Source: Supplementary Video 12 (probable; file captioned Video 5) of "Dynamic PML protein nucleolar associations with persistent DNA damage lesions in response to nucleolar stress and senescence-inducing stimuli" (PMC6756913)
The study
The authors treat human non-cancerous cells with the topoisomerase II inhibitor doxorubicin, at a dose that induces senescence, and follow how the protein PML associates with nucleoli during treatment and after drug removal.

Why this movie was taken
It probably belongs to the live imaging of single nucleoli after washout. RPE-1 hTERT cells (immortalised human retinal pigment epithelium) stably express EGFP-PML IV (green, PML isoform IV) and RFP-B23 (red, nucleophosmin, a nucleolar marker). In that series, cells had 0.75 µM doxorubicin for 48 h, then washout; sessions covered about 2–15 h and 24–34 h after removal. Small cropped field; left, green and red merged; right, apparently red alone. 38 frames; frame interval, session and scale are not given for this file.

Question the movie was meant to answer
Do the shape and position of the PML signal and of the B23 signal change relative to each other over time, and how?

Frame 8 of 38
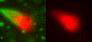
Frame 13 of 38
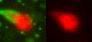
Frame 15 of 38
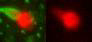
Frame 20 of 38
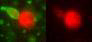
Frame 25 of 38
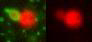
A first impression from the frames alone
B23 falls in the PML compartment, then partly recovers after the shell closes. Seen: the drawn-out B23 becomes a dim streak by frames 18–20, then a compact lobe that is distinct at frame 38. The earlier notes put the share of B23 under PML at about 31%, then 11%, then just under a fifth. Known: B23 in the granular component is mobile and liquid-like. Inference: a simple model of progressive expulsion does not predict the recovery. Compaction of a retained pool probably explains much of it. B23 could also re-enter, or the sealed content could regain affinity for B23. The timing is suggestive, because the reversal follows appearance of the rim facing the nucleolus.

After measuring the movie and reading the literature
Pinched-off nucleolar bud brightens mostly through changing geometry
In one filmed nucleolus, as a PML funnel pinches off a bud, the nucleolar protein B23 under it falls steeply and then seems to return, but a simulated bud with a constant amount of B23 reproduces most of that return, leaving a small rise of unknown cause.

This is one closure in one cell, in a single-plane compressed crop. The tests that would decide the cause, integration in 3D and photobleaching before and after closure, cannot be run on it.

After doxorubicin washout, a funnel of PML on one end of a nucleolus narrows, closes and becomes a small separate shell (a PML-NDS); the paper prints this sequence as Figure 5A. The question is what the nucleolar protein B23 does inside.

The loss is real. The share of red signal under PML falls from 33% to 12% by frame 20, and the fall survives removal of a fitted nucleolus. It accompanies rounding of the nucleolus, so retraction describes it as well as expulsion does.

The raw recovery, to 23%, is mostly geometry. Its low point is the frame when the PML object is farthest from the nucleolus. A simulated pool of constant size, placed in the real PML outline of each frame, goes from 12-13% to 20-22% on its own.

That is not the whole story. After removing the nucleolus, a rise of about 17-40% remains by the fitted models, and the same simulations show none (0 of 8). In-plane compaction therefore does not explain this remainder. Whether it is a step or a continuing rise depends on the model, and a model-free sector analysis is noisy, with a flat distal part. Change of depth or focus, image processing, an imperfect nucleolus model, and true B23 entry all remain open. The rim facing the nucleolus appears at about frames 20-22, close to the onset, but tail loss and rounding happen then too; causation is untested.

None of the five other movies opened shows a funnel closing. Of three with B23 in closed shells, one shows no clear rise (s014), one has flat to falling density (s008), and one rises about 50-60% while PML and neighbouring PML bodies roughly double (s010). The first two speak against general loading of closed shells; the third is confounded.

The paper reports enclosure of nucleolar material and selective B23 accumulation, and proposes active sequestration; it also finds B23 in PML-NDS comparable in density to funnels, which suits retention. The nearest later paper opened reports enrichment over the adjacent nucleolus in fixed cells. I found no time course across closure in either.

Verdict: fall confirmed; raw recovery largely geometric; a small rise in one event is unexplained, with about an 18% chance of being real B23 gain.

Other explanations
(a) Genuine net B23 gain at or after closure, by re-entry or raised affinity, about 20%. For: the residual rise, its onset within a few frames of the near rim, continued rise in the two-component fit; the authors infer 'ongoing active sequestration'; red in a closed ring in s010 rises 13.4k to 20-21k at stable radius. Against: no trend from 24 to 38 in 6 of 6 common-body fits; flat distal sector signal; s014 without clear rise; s008 density flat to falling; s010 confounded by PML and neighbours doubling; authors find B23 in PML-NDS comparable in density to funnels. No FRAP, no z-data.
(b) Blur from the approaching nucleolus explaining everything, about 8%. For: raw minimum at greatest separation, two-component amount rising as separation falls, flat distal signal. Against: a lobe remains after subtraction; blurred constant-pool simulations do not rise, even with a mirrored non-parametric body.
(c) Bleed-through, bleaching or rescaling, about 2%.
(d) Progressive expulsion alone: fits frames 1-20 but does not predict the later residual rise.

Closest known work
Nearest opened: PMC6756913 (source; same event): enclosure and B23 accumulation, no time course. PMC11466457 (eLife 2024; passages read): I-PpoI-induced PML-NDS contain B23 at a level above the associated nucleolus, plot profiles in fixed cells; same compartment, but I found no live B23 kinetics across closure in those passages. Left as new: only the measured fall and a small, unexplained later rise in one closure.
Not opened, abstracts only: PMC3595268 (photobleaching of NPM after UV); PMC4786410 (NPM1 in liquid-like droplets).

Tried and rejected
Rejected as too unstable: point reflection as blur estimate (its 18-23 to 33-38 change is about +26% but scattered), half-plane fit (negative integrals) and fixed disc at peak excess. Kept but weak: model-free sector. My first claims that in-plane compaction accounts for the blur-subtracted rise, and that the amount is flat after frame 24, were withdrawn: constant-pool simulations do not rise and one fit does trend. An earlier simulation used a fixed round lobe and only the per-frame fit. In s014 one frame (22) failed tracking through defocus. Captions are scrambled: s014 matches Figure 5F, s010 5E, s008 5D; s015 is PML only, s016 a SIM rotation.

